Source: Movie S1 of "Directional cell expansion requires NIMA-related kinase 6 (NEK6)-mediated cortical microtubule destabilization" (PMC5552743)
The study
The authors ask what NIMA-related kinase 6 (NEK6) does in directional cell growth in Arabidopsis thaliana seedlings. They compare wild type with the loss-of-function mutant nek6-1, and follow microtubules, the tubulin polymers lying just under the plasma membrane, in living epidermal cells.

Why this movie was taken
It is the wild-type reference for matching time-lapse movies of the mutant. It shows an epidermal cell of the hypocotyl (seedling stem). The microtubule marker in these experiments is GFP-TUB6, a fluorescent beta-tubulin; the movie legend does not name it, but the text indicates it. There is one panel, with signal shown in blue to white, apparently a display colour scale in which paler means brighter. Images were taken every 3 s, with a printed clock running from 0 to 297 sec (100 frames). Scale bar 10 µm. The imaging was probably spinning-disk confocal. No drug treatment is mentioned.

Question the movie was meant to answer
How are cortical microtubules arranged in a wild-type hypocotyl epidermal cell, and how do individual microtubules behave over about five minutes?

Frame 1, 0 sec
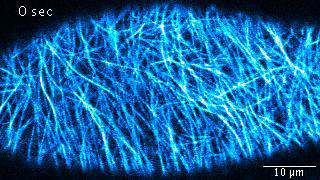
This hypocotyl epidermal cell holds its microtubules as a dense sheet just inside the plasma membrane, and that sheet helps set the direction in which the cell grows. From other work, cortical microtubules guide cellulose synthase complexes, so a transverse array favours transversely laid cellulose and elongation along the stem. Plant cells build this array without a centrosome: new microtubules usually start from γ-tubulin complexes on existing ones, often branching at about 40°, or growing parallel to them. Plus ends then switch between growth and shrinkage, minus ends freed by katanin can slowly lose subunits, and encounters between microtubules lead to bundling, crossover or catastrophe. NEK6 is present here, so this cell gives the baseline for asking what its loss does to microtubule behaviour.

At the start, most GFP-TUB6-labelled microtubules run transverse to oblique across what is probably the cell's long axis, so the array is biased but not strictly parallel. Brighter strands probably contain several bundled microtubules, while fainter ones may be single polymers. A few cross the main direction steeply, including a bright, nearly longitudinal strand in the close-up, and could be discordant microtubules that have not been removed. One frame cannot show polarity or which ends are growing; the following frames can.

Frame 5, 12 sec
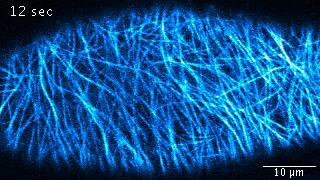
The array holds its architecture over these 12 seconds: the main transverse-to-oblique bundles keep their positions and curvature, and the strands crossing them steeply persist, including the long one running closer to the cell's axis. This fits what is known from other work, that cortical microtubules are tethered to the plasma membrane and change mainly by gaining or losing subunits at their ends rather than by sliding sideways. In Arabidopsis cotyledon cells, plus ends grow at about 7 µm per minute [PMC5443160], so a growing end would probably advance only about 1.5 µm here, which is hard to follow in such a crowded sheet.

I cannot yet assign a secure growth, shrinkage or severing event. The right half of the cell softens at 3–6 s and is sharp again by 9 s, and the whole cell is dimmer at 12 s, probably because the focal plane shifted slightly, so fading strands should not be read as depolymerization.

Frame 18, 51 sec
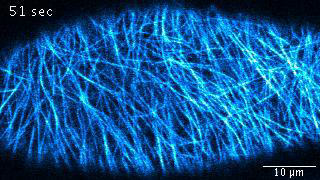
The array is now remodelling strand by strand while its transverse-to-oblique bias holds, the behaviour expected of tethered polymers that turn over at their ends. The long, nearly longitudinal strand in the right half stays strong to about 33 s; its stretch nearest the cell's right end then loses more than half its signal by 45 s, although neighbouring oblique bundles remain bright. This suggests that it lost one or more microtubules, but a thinner strand persists, so it has not been fully removed.

In the lower middle, a thin, nearly longitudinal microtubule grows across a steep bundle instead of stopping there: from about 24 s a tip emerges on the far side and advances about 3 µm toward the cell's left end by 51 s. Roughly 5–7 µm per minute is a plus-end rate, so this end is probably the plus end. On the near side, the arm that ran up to the same crossing fades between about 36 and 51 s. If both belong to one microtubule, it gains polymer in front while losing it behind, but the rear loss is too fast for steady minus-end shortening, so severing at the crossing or catastrophe of a separate microtubule may contribute.

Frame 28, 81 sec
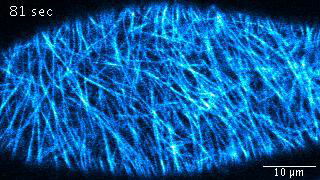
The array keeps its transverse-to-oblique bias while the right half of the cell turns over further. The nearly longitudinal strand there is still traceable at about 60 s, breaks into weak segments by 66 s, and is largely lost from about 72 s, which supports depolymerization of its remaining microtubules. Nearby oblique bundles also weaken, however, so the loss is not clearly selective for discordant microtubules. A focus change at 69 s probably contributes, since this region also becomes hazier.

Growth continues at the same time. The lower-middle microtubule keeps extending along the cell's axis, its tip gaining about 2.5 µm at 5–6 µm per minute. On the other side of the steep bundle, a second nearly longitudinal strand reappears from about 57–60 s along the path of the arm lost earlier and lengthens toward that bundle at a similar rate, so discordant polymer is being made as well as removed.

Mid-cell, one oblique bundle gains a bright spot near its end by 57 s, and short strands at different angles are clearer around it from 72 s onward. Overlapping microtubules, new bundling or branched nucleation could explain this; nucleation remains a guess.

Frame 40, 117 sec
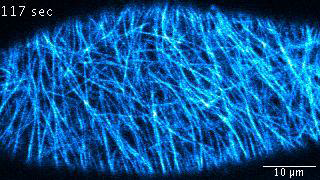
The cell is now swapping microtubules along existing tracks, losing polymer from some bundles while growing single microtubules across others, and the overall bias survives. A bright oblique bundle mid-cell stays strong to about 93 s, then its upper several micrometres dim by about 105 s, leaving a thin trace along the same path. One or more members probably depolymerized while others remained. Nearby, a curved oblique strand becomes distinct by about 105 s, through growth or bundling.

Three discordant microtubules grow visibly. The lower-middle one advances about 4 µm toward the left end at roughly 6 µm per minute. The shorter one on the other side of the steep bundle lengthens until its tip meets that bundle at about 100 s, then stops. Below them, a third nearly longitudinal microtubule passes the steep bundle at about 102 s and bends away from the cell's axis as it extends, also at about 6 µm per minute. These rates identify the advancing ends as plus ends, by comparison with other Arabidopsis cells [PMC5443160]. One stops at the bundle while two others pass it, so an encounter has no fixed outcome here. Discordant microtubules are not being cleared, so this interval does not show net sharpening of the array.

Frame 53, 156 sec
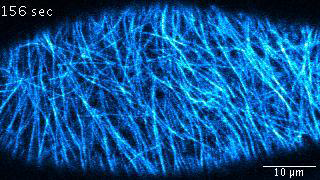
The cell is both losing and growing off-axis microtubules, so the array turns over without becoming clearly more ordered. Mid-cell, the short, nearly longitudinal strand that had stopped at the steep bundle loses its whole length of about 5 µm between 126 and 138 s, while the tracks beside it persist. About 25 µm per minute is close to plus-end shrinkage in other Arabidopsis cells and far above minus-end loss [PMC5443160], so catastrophe is likely, though severing cannot be excluded. The longitudinal arm of a bright V-shaped junction also fades, and an oblique bundle there now bends into a short longitudinal run.

Meanwhile the lower-middle microtubule crosses an oblique bundle and advances about 3 µm more toward the left end, and the bending microtubule below it extends steadily at about 6 µm per minute, crossing steep and oblique bundles. A steep strand mid-cell also becomes traceable about 2 µm further and meets the end of an oblique bundle by 150–156 s, probably by plus-end growth. Crossing is thus common here, and it keeps discordant members in the array. A curved strand stands out near the cell's left end by 156 s, but focus may contribute.

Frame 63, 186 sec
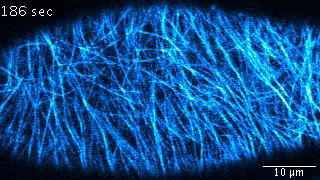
Several off-axis microtubules now shrink rapidly while the oblique tracks they cross persist, so the array becomes locally better aligned. Mid-cell, a nearly longitudinal strand about 10 µm long is clear to about 165 s, then retreats from its right end so that half is gone by 174 s; a shortened, faint remainder is still traceable at 186 s. In the lower middle, the microtubule that had been growing toward the left end reverses at about 162 s and loses about 5–6 µm by 177 s. Both retreat at roughly 20–25 µm per minute, close to known plus-end shrinkage after catastrophe [PMC5443160]. The lower-middle one then stops shrinking and begins to lengthen again along the same path, which looks like rescue, although a partner bundled with it could also be growing.

The bending microtubule below it goes differently: its older, trailing part disappears between 162 and 168 s, while its leading part lasts to 177 s and is gone by 180 s. Severing at a crossing would explain why the middle and rear were lost first, but the cut itself is not resolved. The short longitudinal run mid-cell also weakens after 171 s. Elsewhere, nearly longitudinal strands become clearer near the upper margin, so sharpening is local, with no cell-wide reorientation.

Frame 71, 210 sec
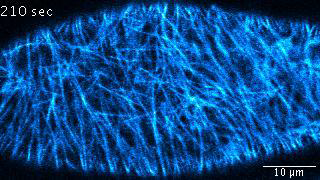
The cell rebuilds an off-axis microtubule while its transverse-to-oblique array persists. In the lower middle, the nearly longitudinal strand left short by the earlier shrinkage grows back along the same path: its left tip advances about 2.5–3 µm between 186 and 207 s and then reaches a long transverse-to-oblique bundle, where it is still present at 210 s. The tip can be followed continuously at 6–7 µm per minute, close to plus-end rates in other Arabidopsis cells [PMC5443160], so growth accounts for it without needing a focus change. Regrowth of discordant strands therefore still offsets their loss.

The abrupt softening at 210 s is not array disassembly. The bright oblique bundle in the right half stays strong to about 207 s, then dims within one frame yet keeps its path, while short microtubule segments sharpen along the curved margins. The focal plane has probably moved deeper, so the diffuse patches are likely unpolymerized GFP-TUB6 in the cytoplasm under the cortex. I therefore cannot call any catastrophe from this last dimming.

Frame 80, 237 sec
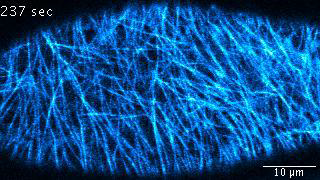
The array has survived intact: by 219 s the oblique bundles in the right half of the cell are sharp again on the tracks they held before the 210 s softening. Regrowth on that scale within seconds is implausible, so this supports a focus change rather than disassembly, and the bundles stayed attached to the cortex.

Off-axis microtubules also persist. The nearly longitudinal strand in the lower middle straightens and grows through the oblique bundle it had reached: by 237 s its left tip is about 3 µm beyond, still advancing at 6–7 µm per minute. A growing plus end thus crossed the bundle without being stopped or turned into it. In the right half, a longitudinal strand about 5 µm long bridges two oblique bundles and is clearest at 234–237 s, perhaps through added polymer or better focus.

Near the cell's left end, a long oblique track is traceable again by 222–225 s and remains so at 237 s, another track that survived the softening. The wild-type array thus keeps its bias while tolerating discordant members.

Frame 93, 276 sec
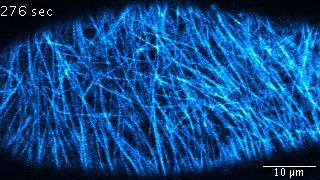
The cell removes one discordant microtubule here while others grow or appear, so turnover continues within a persistent transverse-to-oblique array. In the right half, the longitudinal strand bridging two oblique bundles is bright to 243 s, much weaker by 249 s, a faint trace to about 264 s and gone by 276 s. The bundles it joined remain, which favours depolymerization over a focus change; severing at a crossover could have triggered it.

In the lower middle, the nearly longitudinal strand's left end advances about 4 µm over the interval at 6–7 µm per minute, the usual plus-end rate. Its opposite end holds to 267 s and then loses several micrometres within about one frame. That resembles treadmilling but is too abrupt for minus-end loss, and even for catastrophe, so a severed piece detaching from the cortex or a local focus change is more likely.

Two strands leaning against the main bias also strengthen. One near this microtubule's path is distinct from about 243 s and by 273 s continues as a long line across mid-cell, too suddenly for end growth alone; another, to the right of the steep lower-middle bundle, is distinct from about 258 s. Growth, bundling and refocusing may all contribute.

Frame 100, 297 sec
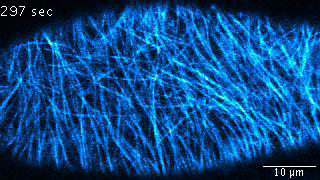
The cell ends as it began, exchanging individual microtubules within an array whose transverse-to-oblique bias holds. Mid-cell, the long strand leaning against that bias is clear at 276 s; its lower 3–4 µm are lost by about 285 s, but its upper part is still there at 297 s, as are the oblique bundles it crosses. Depolymerization from the lower end or from a cut at a crossing would explain this partial loss. In the lower middle, the nearly longitudinal strand stops lengthening visibly; its leading part stays strong while the part behind remains faint.

New discordant polymer offsets these losses. To the right of the steep lower-middle bundle, the strand leaning against the bias that was already present at 276 s extends its lower end by about 3 µm by 294 s, probably through plus-end growth, and a nearly longitudinal strand beside it becomes continuous across several bundles. In the right half, oblique bundles look more continuous, perhaps through added polymer or steadier imaging.

Over five minutes, then, this wild-type cell neither reorients its array, whose mean direction shifts by only about 2°, nor clears every off-axis microtubule. Whether nek6-1 differs requires measured comparison with the mutant movies.

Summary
The hypocotyl cell maintains an ordered cortical array while its individual microtubules turn over. In other work, membrane-tethered microtubules exchange tubulin mainly at their ends and guide cellulose synthesis, linking array direction to growth direction. Here the GFP-TUB6-labelled array kept a transverse-to-oblique bias from 0 to 297 s, about 62–64° from the cell's long axis on average, with many tracks persisting as bundles gained or lost polymer.

Off-axis microtubules came and went. A nearly longitudinal strand in the right half weakened after about 33 s and was largely lost by 72 s; a short one mid-cell grew, stopped at a steep bundle and vanished at 126–138 s; a bridging strand was gone by 276 s. In the lower middle, a microtubule grew toward the left end from about 24 to 160 s, shrank by 177 s, then regrew along the same path until about 276 s. Neighbouring bundles survived, favouring depolymerization. Other discordant strands appeared late, so losses did not clear the array. The softening at 210 s reversed by 219 s and was probably a focus change.

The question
The movie answers the question for one cell. Arrangement is clear: a dense, mainly transverse-to-oblique array with bundles, crossings and persistent off-axis members, whose overall alignment barely changes. Some individuals can be followed, mainly discordant ones that cross open ground between bundles. Their tips grow at about 5.5–7 µm per minute and shrink at roughly 20–25 µm per minute, close to plus-end values in Arabidopsis cotyledon cells, 7.4 and 18.7 µm per minute [PMC5443160]. This gives their likely polarity and supports catastrophe, and one probable rescue. Growing tips often cross bundles, and one stopped at a bundle. Nucleation and severing are not resolved, and most microtubules inside bundles cannot be followed. This cell alone cannot show what NEK6 does. The matched nek6-1 movie shows a cell whose microtubules curve and lack a common direction, with far more longitudinal polymer, but one cell each is only an illustration.

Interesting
1. Microtubule direction varies along the cell: tracks at the left end lean about 20° off transverse in the direction opposite to the mid-cell slant at the start, middle and end. Local geometry or separate array domains might cause this. I am confident of the pattern, not the cause; map orientation across whole, three-dimensionally imaged cells.

2. A strand leaning against the mid-cell bias recurs at the left end throughout, although it weakens in the middle of the movie, while off-axis strands elsewhere vanish. It may be a stable bundle or aligned with its local domain. Confidence is moderate; measure lifetimes against local orientation, and image katanin and end-binding reporters.

3. Some discordant microtubules lose their trailing part abruptly while the leading part persists, as at 162–168 s and 267–270 s. This is too fast for minus-end loss, which is about 1.4 µm per minute in other cells [PMC5443160]. Severing is a candidate, since cortical microtubules are preferentially cut near nucleation sites and crossings, and blue light, which GFP imaging normally uses, increases cutting of longitudinal ones [PMC4389349]; detachment or focus could also contribute. Confidence in the pattern is moderate and in the cause low; co-image katanin and EB1, with focus held constant, and vary the light dose.

